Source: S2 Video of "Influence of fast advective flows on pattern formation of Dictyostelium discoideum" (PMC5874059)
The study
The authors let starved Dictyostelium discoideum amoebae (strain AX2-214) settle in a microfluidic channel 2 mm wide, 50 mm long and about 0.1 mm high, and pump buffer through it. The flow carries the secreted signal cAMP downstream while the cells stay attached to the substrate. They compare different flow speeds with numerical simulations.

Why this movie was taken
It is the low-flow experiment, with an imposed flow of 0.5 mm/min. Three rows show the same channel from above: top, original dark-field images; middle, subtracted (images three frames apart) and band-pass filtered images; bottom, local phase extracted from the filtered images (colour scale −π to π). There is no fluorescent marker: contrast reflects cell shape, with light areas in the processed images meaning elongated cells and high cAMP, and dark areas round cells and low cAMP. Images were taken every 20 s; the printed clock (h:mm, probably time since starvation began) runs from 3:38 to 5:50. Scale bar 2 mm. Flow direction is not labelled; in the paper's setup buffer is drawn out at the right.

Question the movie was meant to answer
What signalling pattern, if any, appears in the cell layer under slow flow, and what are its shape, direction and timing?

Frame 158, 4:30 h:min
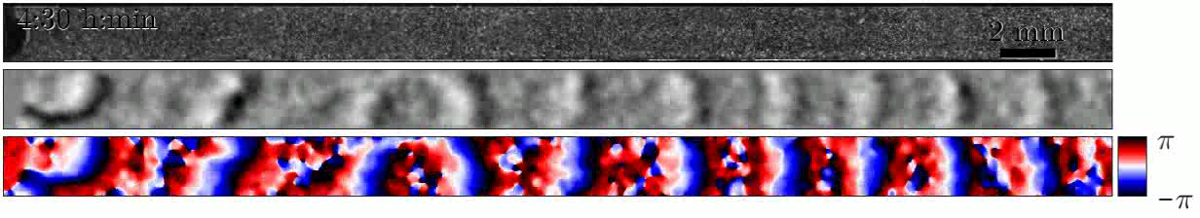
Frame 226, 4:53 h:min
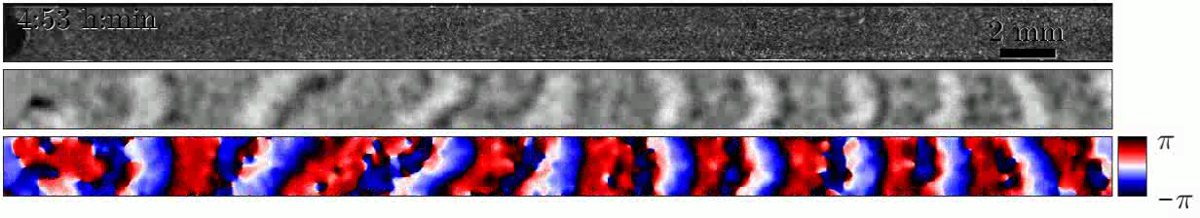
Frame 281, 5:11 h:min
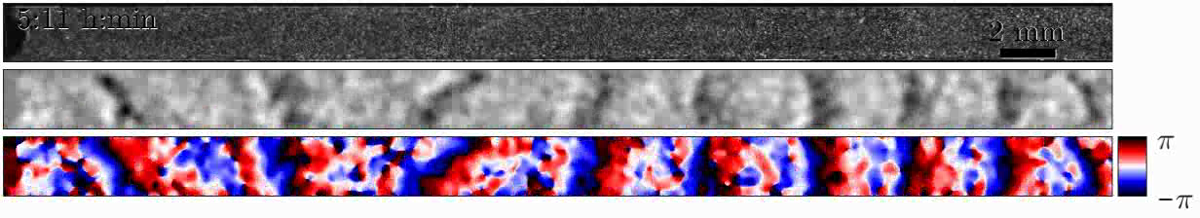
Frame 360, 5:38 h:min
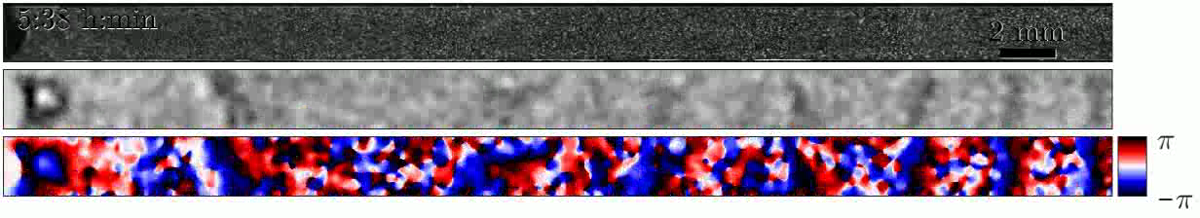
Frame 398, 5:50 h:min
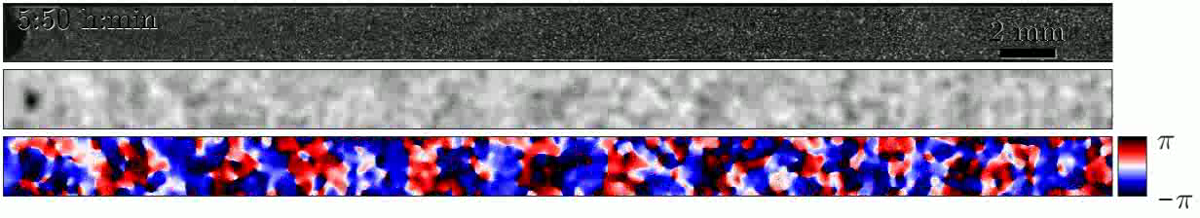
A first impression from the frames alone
Mid-channel fronts more than double in speed and draw apart, ending much faster than flow plus ordinary relay. Seen in frames: mid-channel fronts travel at about 0.65 mm/min near 4:10 and about 1.4-1.5 mm/min after 5:30. Gaps grow from 3-4 mm to 11 mm or more, while bands near the outlet stay 3-4.5 mm apart. Established: the paper's no-flow movie gives about 0.35-0.5 mm/min for relay, so adding 0.5 mm/min of flow should give about 1 mm/min at most. Inference: the late fronts may be partly phase waves. Cells close to self-oscillation would fire in a timed sequence and need little cAMP from neighbours. Faint, broad, near-simultaneous responses fit this, but a simple rise in excitability with development also fits.

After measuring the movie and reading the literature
Mid-channel signal waves accelerate; slanted fronts explain part
In one slow-flow movie of slime-mould cells, signal waves speed up and draw apart in the middle of the channel while staying slow near the outlet, and the slant of the wave fronts accounts for part, though not clearly all, of the extra speed.

No test in this movie separates relayed waves from phase waves: flow was never stopped, there is no gap in the cell layer and no cAMP reporter. The cause below is therefore inference, from one movie.

The first reader saw something real. At 14.5-20 mm the first 9 of 17 tracked fronts run at 0.58-0.92 mm/min and the last 8 at 0.99-1.43. Near the outlet 17 of 17 stay at 0.46-0.66. Mid-channel gaps open from about 4-6 mm to 10-12 mm. The original dark-field row gives the same axial speeds as the authors' filtered row. Only the last three fronts at 9-14.5 mm are very fast (1.7-2.6), and there the signal barely exceeds shuffled data. Three global steps shift all fronts but miss the two fastest crossings. At 3-9 mm tracking shows no rise.

Are late fronts faster than flow plus relay? Along the channel axis, yes. But mid-channel fronts slant, and some become V-shaped, and a slanted front carried by flow covers the axis faster than it advances at right angles to itself. After correction for tilt and 0.5 mm/min of flow, 8 of 10 filtered half-width fits give 0.37-0.64 mm/min, near the paper's 0.45. Against this, only 3 of 6 fits to the original data do so; the others give 0.70, 0.91 and 1.25, and both filtered fits at 17-20 mm are high. The fits overlap, are loose and lack a matched null. Tilt explains part of the excess; I cannot say all.

The additive sum is also rarely reached. Outlet waves run within 0.14 mm/min of nominal flow, and in the 1, 3 and 4 mm/min periods of two other movies 59 of 59 fits lie at or below flow plus 0.45. Part of the acceleration may thus be slow waves approaching ordinary speed. Interval alone does not explain it: at matched intervals the speed at 14.5-20 mm rises 0.65, 0.78, 1.21 (n=2, 3, 8). Without flow, windows are mixed: two flat, one falling, one rising. The rise and gradient repeat partly in one of three movies, with start-up mixed in.

Upstream excitability, or phosphodiesterase carried downstream, could cause this; neither was measured. Phase waves remain open for the last three fronts. The paper's flow-off run slowed to 0.37 mm/min, yet only 4 of 8 of my windows just after flow-off were that slow (0.45 or less).

The paper shows this experiment as one snapshot, Fig 3a, without speed against time. Its earlier low-flow companion could not be read, so novelty is uncertain.

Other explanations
A. Phase waves in nearly self-oscillating cells, for the last three fronts at 9-20 mm (about 25%). For: faint fronts; 3 of 6 original-data residuals high; Fig 12 simulation has nearly flat fronts near the inlet; in S10 long after flow-off some windows reach 0.8-1.07 mm/min without flow (tilt and multiple centres not separated). Against: 8 of 10 filtered residuals at 0.64 or less; the paper saw S10 waves slow to 0.37 when flow stopped, but in my windows soon after flow-off only 4 of 8 are at or below 0.45 (others 0.49, 0.61, 0.70, and 2.05 at low coherence).
B. Longer interval alone (about 5%). Against: at intervals of 5.5-6.6 min, 14.5-20 mm rises 0.65, 0.78, 1.21 (n=2, 3, 8) and 20-25 mm 0.61, 0.69, 0.94 (n=2, 3, 6). Not decisive at 9-14.5 mm (1.65, 0.93, 1.64; n=1, 2, 6), where the first is a mis-join.
C. Pump drift (about 3%). Against: flow is shared by all positions, yet 17 of 17 outlet fronts stay at 0.46-0.66.
D. Wrong joining or global steps as the main cause (about 7%). For: weak late stretch. Against: originals agree, and three width thirds show steep late segments.
E. Development alone (about 10%). Against: S1 windows mixed, no common rise.

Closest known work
Nearest: PMC5874059 (opened), same data; gives one speed per flow rate. Left as new: the change of speed with time and position in S2. PMC10027319 (passages opened): without flow, waves become more frequent and slower with development, with a dispersion relation; here speed rises at matched intervals under flow. PMC6408547 (passages opened): model with trigger-wave dispersion and density-dependent speed, no flow. The group's earlier low-flow paper (ref 15) and 2017 theory paper were not found by search and not read; they may already show it.

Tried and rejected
Skipped or duplicated frames (global steps found, but at other frames); filter artefact (originals agree on axial speed); interval alone; flow drift (outlet steady). Matching zone-boundary speed to group velocity was dropped because wave-number conservation forces it. Short-window periods in S10 and S12 hit search limits and were not used. Correction to my first report: S12 flow steps were re-dated from the Fig 13 axis (start about 209 min), so frames 195-225 are at 3 mm/min and 255-375 at 4 mm/min; the window at 225-255 straddles a step and is not counted. The first report also leaned on filtered tilt fits and under-weighted the contrary original-data fits.

